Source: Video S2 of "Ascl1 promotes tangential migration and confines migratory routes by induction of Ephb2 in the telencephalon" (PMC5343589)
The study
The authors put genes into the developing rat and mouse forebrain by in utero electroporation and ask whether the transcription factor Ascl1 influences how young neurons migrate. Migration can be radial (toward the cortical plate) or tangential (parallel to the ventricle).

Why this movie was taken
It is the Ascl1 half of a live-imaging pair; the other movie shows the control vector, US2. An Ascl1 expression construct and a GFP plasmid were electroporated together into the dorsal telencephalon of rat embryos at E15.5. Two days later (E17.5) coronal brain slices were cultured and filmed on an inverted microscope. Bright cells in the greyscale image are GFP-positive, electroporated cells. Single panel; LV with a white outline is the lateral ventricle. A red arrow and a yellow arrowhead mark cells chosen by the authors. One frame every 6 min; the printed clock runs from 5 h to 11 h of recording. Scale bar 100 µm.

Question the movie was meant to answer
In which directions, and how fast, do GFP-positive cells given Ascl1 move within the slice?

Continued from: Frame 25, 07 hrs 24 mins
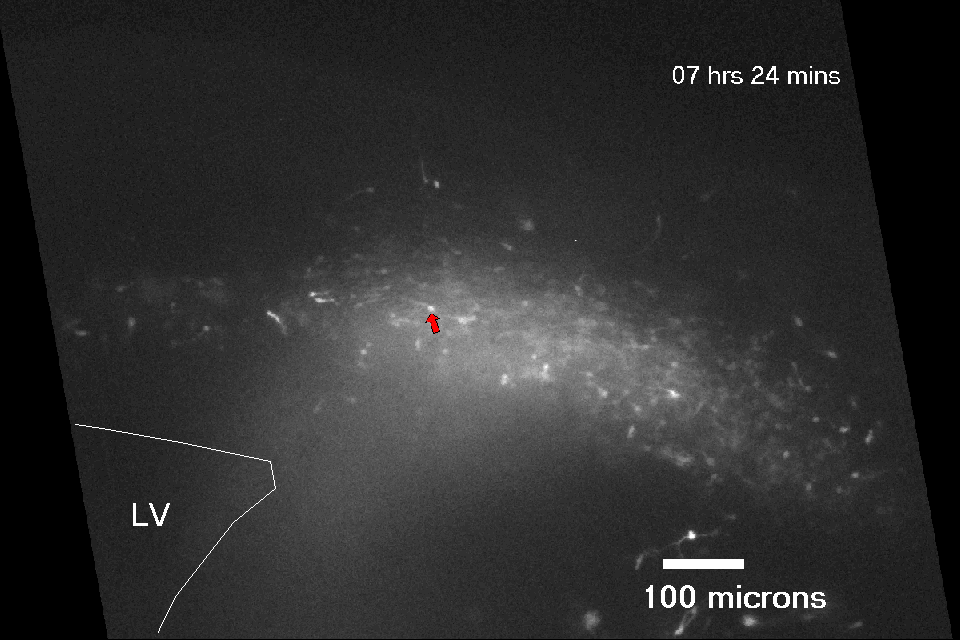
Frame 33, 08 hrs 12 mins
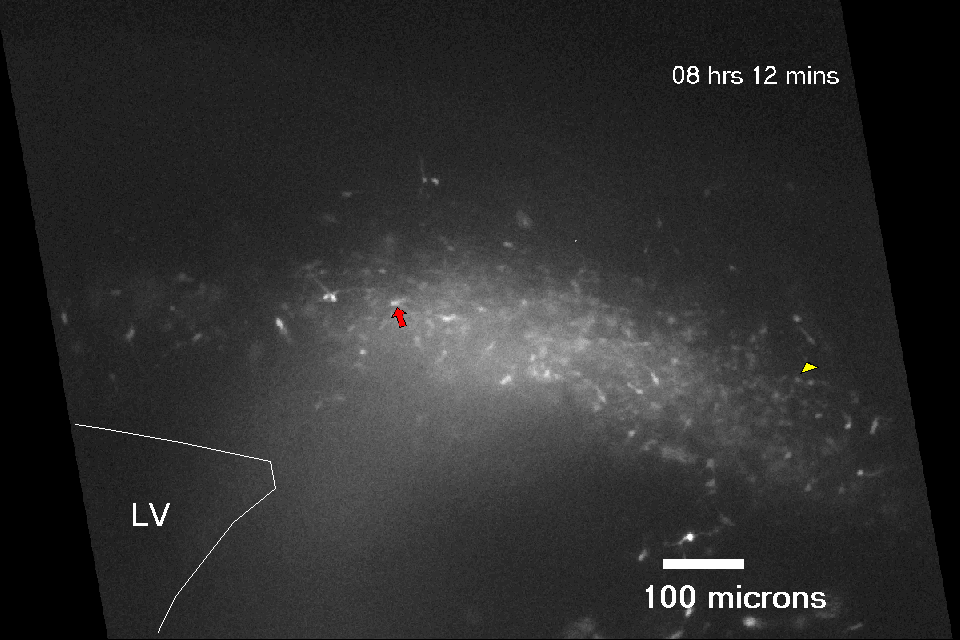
The tracked neuron keeps migrating tangentially by stepping. It covers roughly 40 µm medially in 48 minutes (about 50 µm/h), creeping at first, then advancing about 12–14 µm in each of two six-minute bursts with a near-stop between them. It ends elongated along the band, which fits repeated pulling of the nucleus into a leading process. Its bright neighbour follows more evenly, by about 20 µm.

In the lateral band, the compact bright body stretches and separates into two profiles, which shift about 20 and 40 µm medially, one also pialward. These are probably two overlapping cells parting, though division cannot be excluded. This contrasts with the lateral step seen there earlier.

The medial group's bright bodies converge again about 10 µm farther laterally and show a long process medially and pialward, while the lower soma moves about 10 µm toward the ventricle, further supporting its repolarization. Far laterally, one cell covers about 30 µm medially and pialward, much of it between 07:48 and 08:00, and another edges up to 10 µm pialward, so outward migration persists. The inward-moving cell reaches a small cluster beside the newly placed arrowhead. The faint marked cell is hard to separate from that cluster and shows no clear net displacement yet.

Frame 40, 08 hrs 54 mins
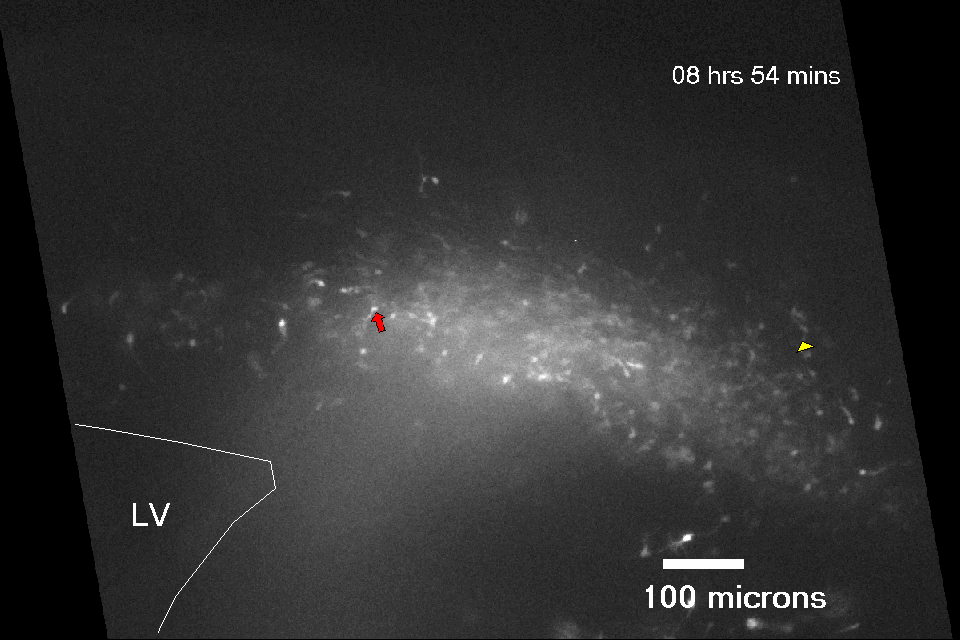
The two marked neurons now show both migration modes side by side. The tracked cell continues tangentially, but less evenly: it hardly moves at first, goes about 18 µm medially between 08:24 and 08:36, then holds still as a compact body. Its total is roughly 25–30 µm (about 40 µm/h), as expected if nuclear bursts alternate with rests. The faint arrowhead cell instead goes about 25 µm pialward, at a similar average speed. Its position relies largely on the authors' marker, but it suggests that electroporated cells can still migrate radially.

The bright neighbour's soma follows by some 20 µm medially. Two profiles lie in line ahead of it, but they hardly move from 08:36, so they may be other cells and not its leading process. In the lateral band, the two neurons that had parted each advance medially and pialward, by about 25 µm, and converge in a V.

The medial group's two bright bodies separate again, this time along opposite processes: one goes about 25 µm medially and pialward and the other about 23 µm farther laterally, so one has reversed while the other kept its direction. Their overlap before parting leaves it uncertain which is which. The lower soma stays put but shows a curved process about 35 µm long toward the ventricle.

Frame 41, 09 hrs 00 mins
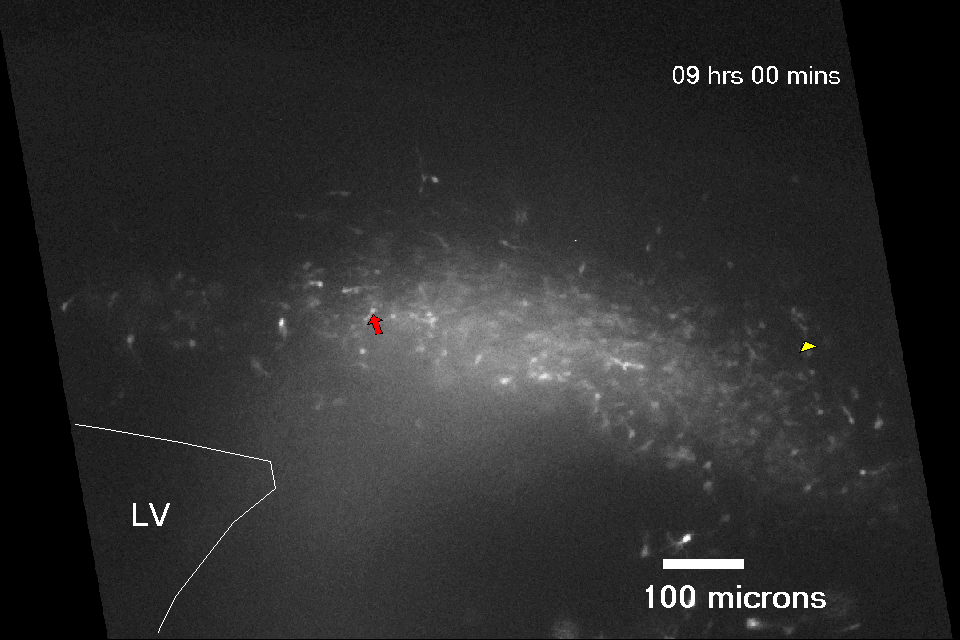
Most labelled neurons are between nuclear steps, so their activity shows mainly as changes of shape. The tracked cell shifts by only a few micrometres and stays compact, continuing the rest that followed its last burst. Its bright neighbour does not move its soma toward the profiles ahead of it. The arrowhead cell makes no clear further pialward advance.

In the lateral band, the V closes into one nearly continuous line along the band, with only a short spur where the second arm was. The two neurons that formed it have probably slid into overlap, each with its long axis turning onto the tangential route. At the band's deep edge, a bright soma flattens parallel to the band without a resolvable step.

Far medially, a compact cell now shows a short process pointing pialward and laterally, so cells are probably still sampling different directions while their somata rest.

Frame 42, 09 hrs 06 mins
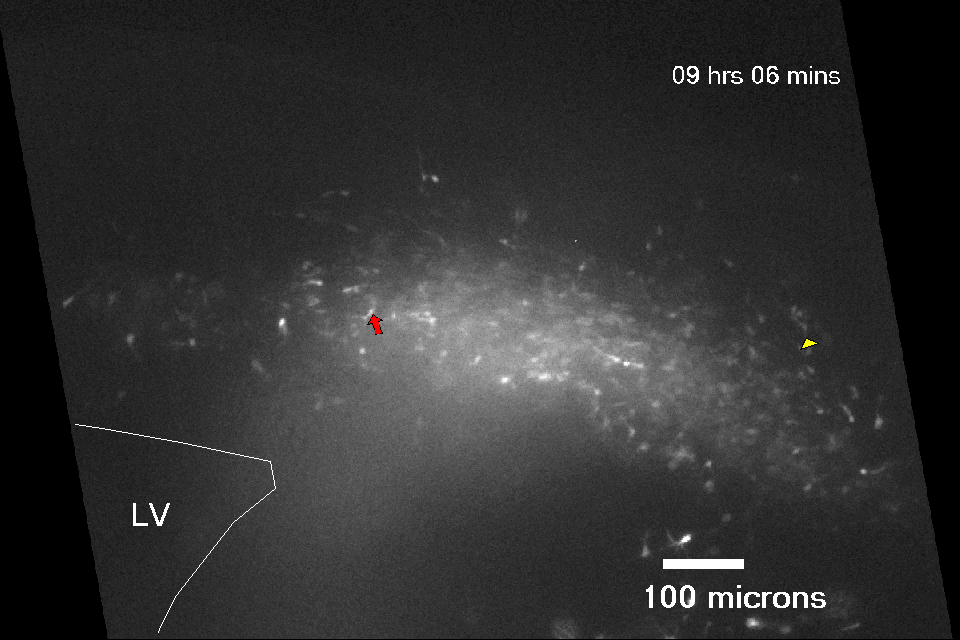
Most labelled neurons stay between nuclear steps, while some reshape their processes. The tracked cell moves its soma by no more than 2–3 µm, but its compact profile becomes oblique, with a short projection pointing pialward. It may be probing outward from its tangential route, although an overlapping cell could give the same shape, and one frame does not show a turn. Its bright neighbour also holds its soma in place.

In the lateral band, the line left when the V closed straightens, and a thin process now reaches about 20 µm farther medially and pialward. The brighter bodies along it barely move, which fits a leading process growing ahead of the nucleus. Slightly sharper focus could instead have revealed an existing fibre.

The arrowhead shifts pialward by about 4 µm, suggesting that the faint cell is at most creeping outward. Far medially, the cell with the short process stretches along it, pialward and laterally, without clear soma displacement.

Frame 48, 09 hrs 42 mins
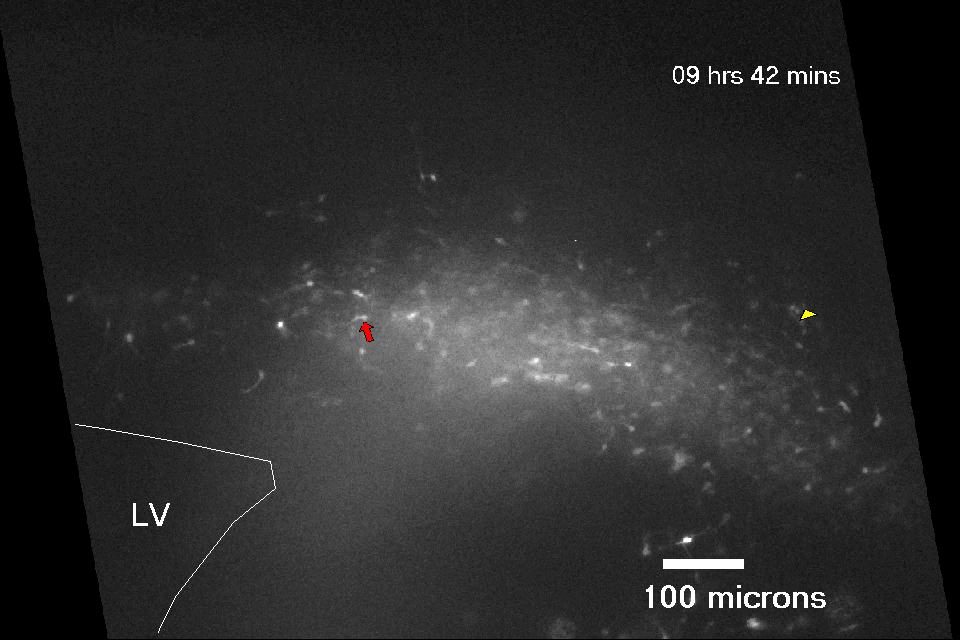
Tangential movement continues in short steps, and the tracked neuron did not turn. It takes a step of about 10 µm medially and slightly deeper in the first six minutes, realigns with the band, then rests until a few more micrometres of advance at the end (about 20 µm/h overall). My earlier suggestion that it was probing pialward gains no support. Its bright neighbour's soma advances about 20 µm medially into the bright line ahead of it, leaving a curved profile behind, either a trailing process or another cell. Close to the tracked cell, one medial-group body goes about 10 µm laterally, mostly late.

In the lateral band, the aligned profiles separate again: a slender one slides medially away from the bright bodies, as expected if two cells had crossed at the V. Deep to the medial group, a neuron now curves a process toward the ventricle.

The arrowhead shifts about 35 µm pialward in the last six minutes, but faint profiles already lay there and the bright spot it had marked stays behind, so this is probably a relocated marker, not a radial burst.

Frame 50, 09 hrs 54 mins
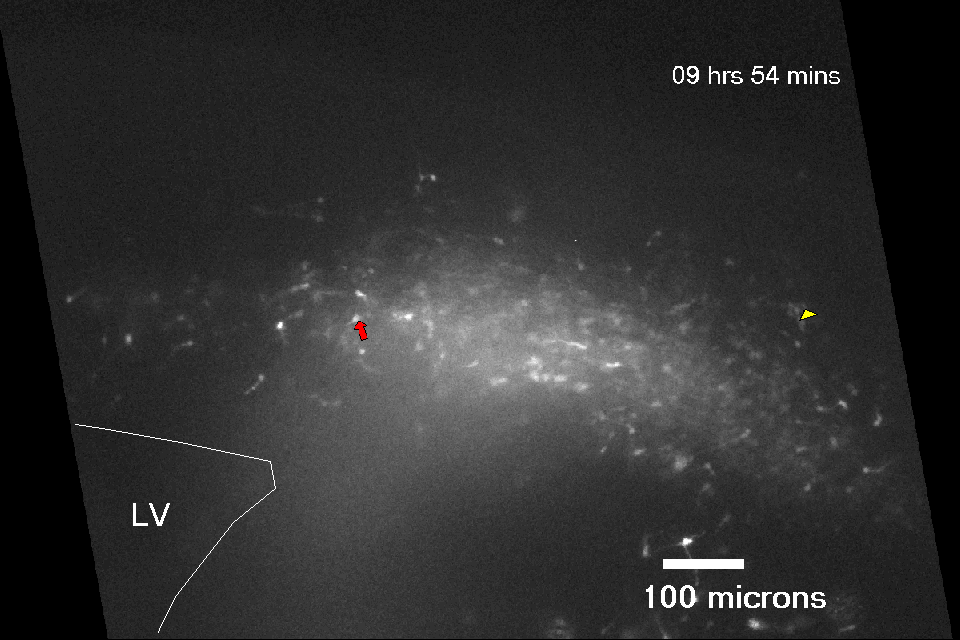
Several neurons in the band now step medially, and the clearest one shows how. In the lateral band, a bright soma with a fainter spot about 20 µm ahead of it first becomes one continuous bar, then ends as a single body near that spot. This resembles migrating interneurons, in which a swelling forms in the leading process and the nucleus then moves into it, although two overlapping cells could look alike. The slender neuron nearby also slides about 15 µm medially, extending a thin process ahead, which further supports its being a separate cell.

The tracked neuron only creeps 5–7 µm medially and rounds up, so it is probably near the end of a step. Its bright neighbour's brightest part moves about 5 µm medially as its body thickens over the line ahead, while the curved profile stays behind, making a separate cell or fibre likelier than a trailing process. One medial-group cell lengthens and shifts about 10 µm medially, late.

The arrowhead cell does not advance, so this interval adds no evidence for a radial burst.

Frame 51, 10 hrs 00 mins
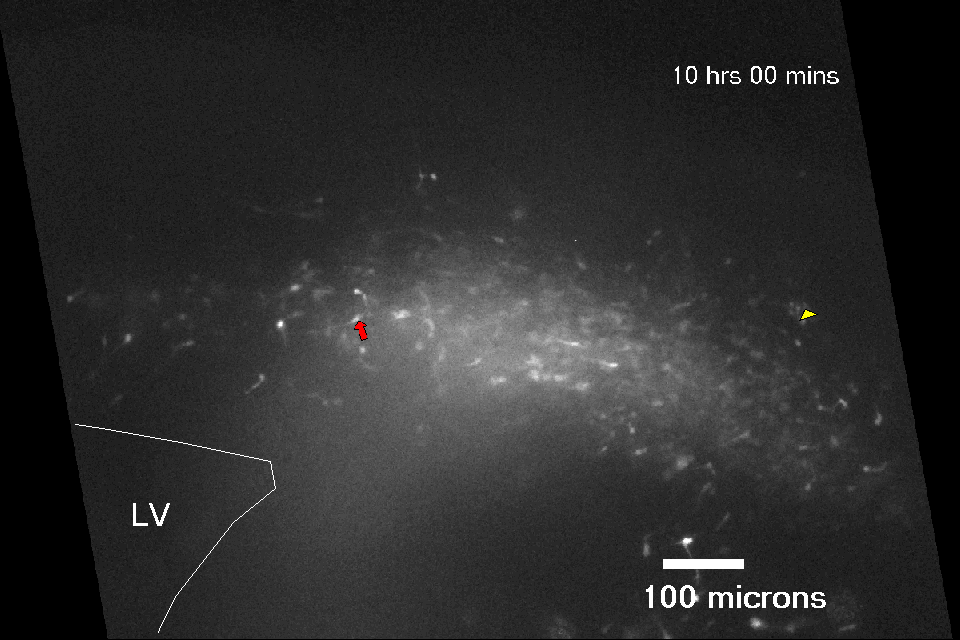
The neurons in the band are mostly resting or extending processes, but one completes a nuclear step. The tracked cell's bright neighbour previously had a fainter spot ahead of its soma. Its bright body now fills that gap as a single rounded profile about 8 µm farther medially, as expected if the nucleus is drawn into a swelling in the leading process. The curved profile behind it stays put and now traces pialward, so it is probably a radially oriented fibre or another cell's process, though better focus may have helped reveal it.

In the lateral band, the soma that had just stepped holds still while a thin process reaches about 20 µm medially, probably preparing the next advance. The slender neuron shortens at its lateral end without moving its brightest part, suggesting rear retraction.

The tracked cell rests. The medial-group cell beside it rounds up about 4 µm medially and pialward, leaving a curved tail behind. The arrowhead cell again makes no clear advance.

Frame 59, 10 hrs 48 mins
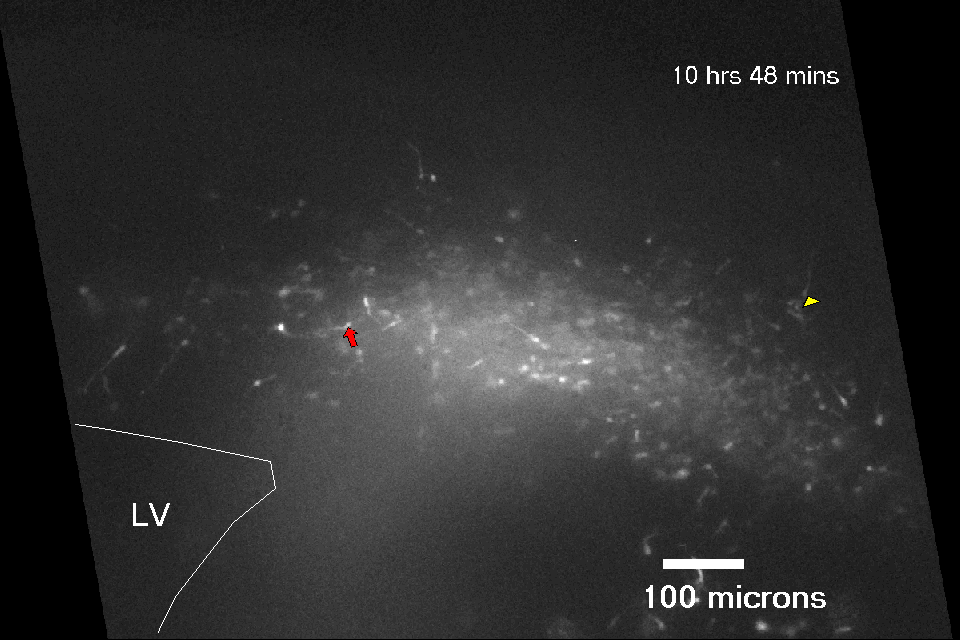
The neurons combine tangential steps with changes of direction. The tracked cell goes only about 15 µm medially and slightly deeper (about 20 µm/h), and a thin process now reaches some 60 µm ahead of it. Its route therefore probably continues, although that process could belong to the stationary bright cell farther medially.

In the lateral band, the slender neuron covers about 40 µm medially, mostly by 10:24. Its soma then stops and sends a process obliquely pialward, which suggests probing an outward turn. The soma behind it advances about 30 µm, mainly between 10:18 and 10:42.

The medial-group cell beside the tracked one reverses, its soma sliding about 15 µm laterally and deeper along what I had called its tail, so that process later served as a leading process. Far medially, two neurons extend long processes toward the ventricle, and one soma follows by about 15 µm.

Radial behaviour also becomes clearer. Beside the arrowhead, a neuron at the edge of the small cluster grows a long pialward process and its soma then rises about 15 µm, mostly by 10:36. One cell of the medial pair extends about 40 µm pialward without moving its soma.

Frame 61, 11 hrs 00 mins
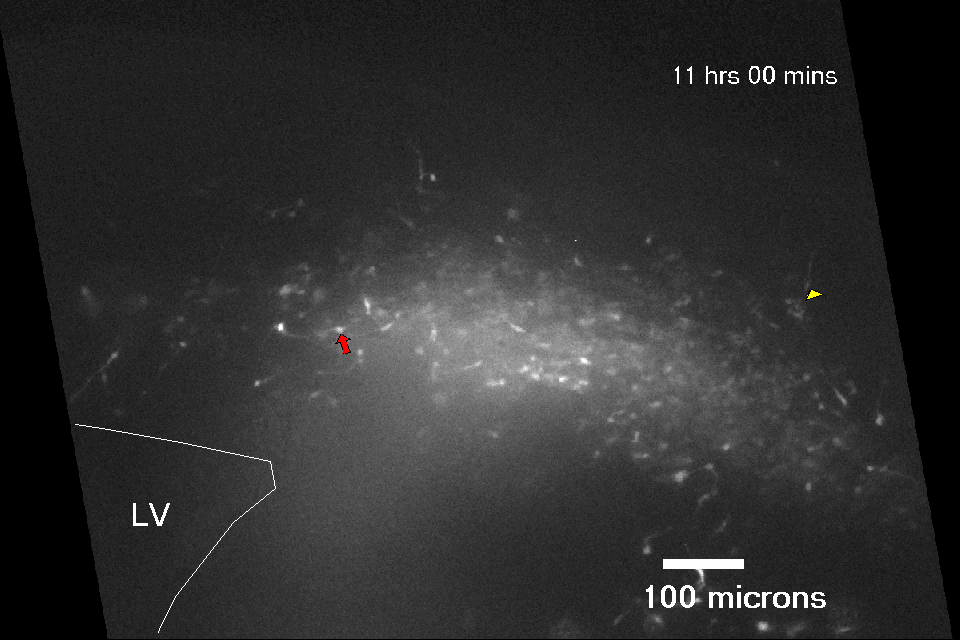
The neurons end the recording still stepping, and one turns outward. In the lateral band, the neuron that had sent a process obliquely pialward now moves its soma about 25 µm along it, medially and outward, mostly in the first six minutes. This supports my reading of that process as a probe for a turn, with the nucleus following where it led.

The tracked neuron advances about 10 µm medially and slightly deeper. Summing its steps since 05:36 gives roughly 40 µm/h, with slower progress later. A far medial bipolar neuron moves about 10 µm medially and toward the ventricle along its leading process, so inward travel occurs too.

The arrowhead neuron now stands clear of the small cluster and moves about 10 µm pialward, mostly in the last six minutes, behind a process more than 50 µm long. The cluster stays in place, so this is true radial advance, not a shifted marker. Labelled neurons therefore travel tangentially both ways, radially, obliquely and toward the ventricle. Only the US2 control can show how much Ascl1 shifts that mix.

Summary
Newborn cortical neurons leave the ventricular zone, put out a leading process and pull the nucleus into it, so they travel in bursts and rests. At 05:00, most GFP-positive cells lay in a band, probably intermediate zone, arching over the lateral angle of the ventricle. The tracked neuron then moved medially along this band. It averaged about 60 µm/h until roughly 07:24, 40–50 µm/h until 08:54 and 20–25 µm/h thereafter, with six-minute bursts of 10–20 µm between rests. Its bright neighbour began the same route at about 06:48. Other cells went laterally, including medial-group bodies from about 05:06 to 08:12, after which one reversed and one went on. Slice drift cannot explain these opposed movements; slow tissue spreading amounts to only some 10–15 µm over the six hours. A lower soma in that group stepped medially by 06:24, then repolarized toward the ventricle by 06:48. A far lateral cell burst outward by 05:18, then turned and travelled some 85 µm inward between 06:06 and 07:42. Other cells stepped pialward, and by 11:00 one lateral-band neuron had turned obliquely outward. Many somata hardly moved. GFP shows electroporation, not each cell's Ascl1 level or identity.

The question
The movie answers the question partly. Labelled cells travelled tangentially in both directions, as well as radially, obliquely and toward the ventricle. The clearest case is tangential: the tracked neuron covered roughly 210 µm between 05:54 and 11:00, about 40 µm/h including pauses, as the frames at 05:54, 06:48, 09:06 and 11:00 show. Multipolar cells normally wander sideways too, but at about 2–4 µm/h [PMC4231986]; cultured interneurons average about 55 µm/h [PMC7642122]. Radial movement is real but less well followed. The arrowhead went about 25 µm pialward between 08:12 and 08:54, then jumped 36 µm at 09:42, probably onto another profile. From 10:18 to 11:00 the marked soma itself rose about 25 µm behind a long pialward process. Crowding and haze prevent counting each mode reliably. In the US2 movie, the cells that moved did so mostly along one roughly radial axis, and its marked cell climbed about 77 µm in six hours; here headings covered all directions. That contrast fits an effect of Ascl1, but one slice of each, differing in density and haze, cannot prove cause.

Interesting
Leading processes often predicted routes. One soma reversed by promoting its faint trailing process (06:36–06:48), and another followed an oblique process outward (10:48–11:00). Ascl1 might alter process choice or stability, and thus direction. In cortex, Ascl1 normally supports radial migration through Rnd3, which restrains RhoA [PMC3383999], so excess Ascl1 might act through the same cytoskeletal route or by changing cell identity. I am moderately confident in the sequence, but not in Ascl1's role. Sparse membrane labelling in Ascl1 and US2 slices, with faster three-dimensional imaging, would test it.

The band carried traffic both ways. This argues against one shared directional cue dominating; cells may instead follow axons, fibres or one another. Bidirectionality is fairly certain, the substrate speculative. Labelling axons and radial glia, then disrupting each, would help.

The tracked neuron slowed as it approached the band's medial end. It could be meeting a boundary, preparing to turn, maturing or suffering in culture. One cell makes this weak evidence. Tracking many cells by position and time would separate location from slice age, and transplanting late cells into fresh slices would test maturation.

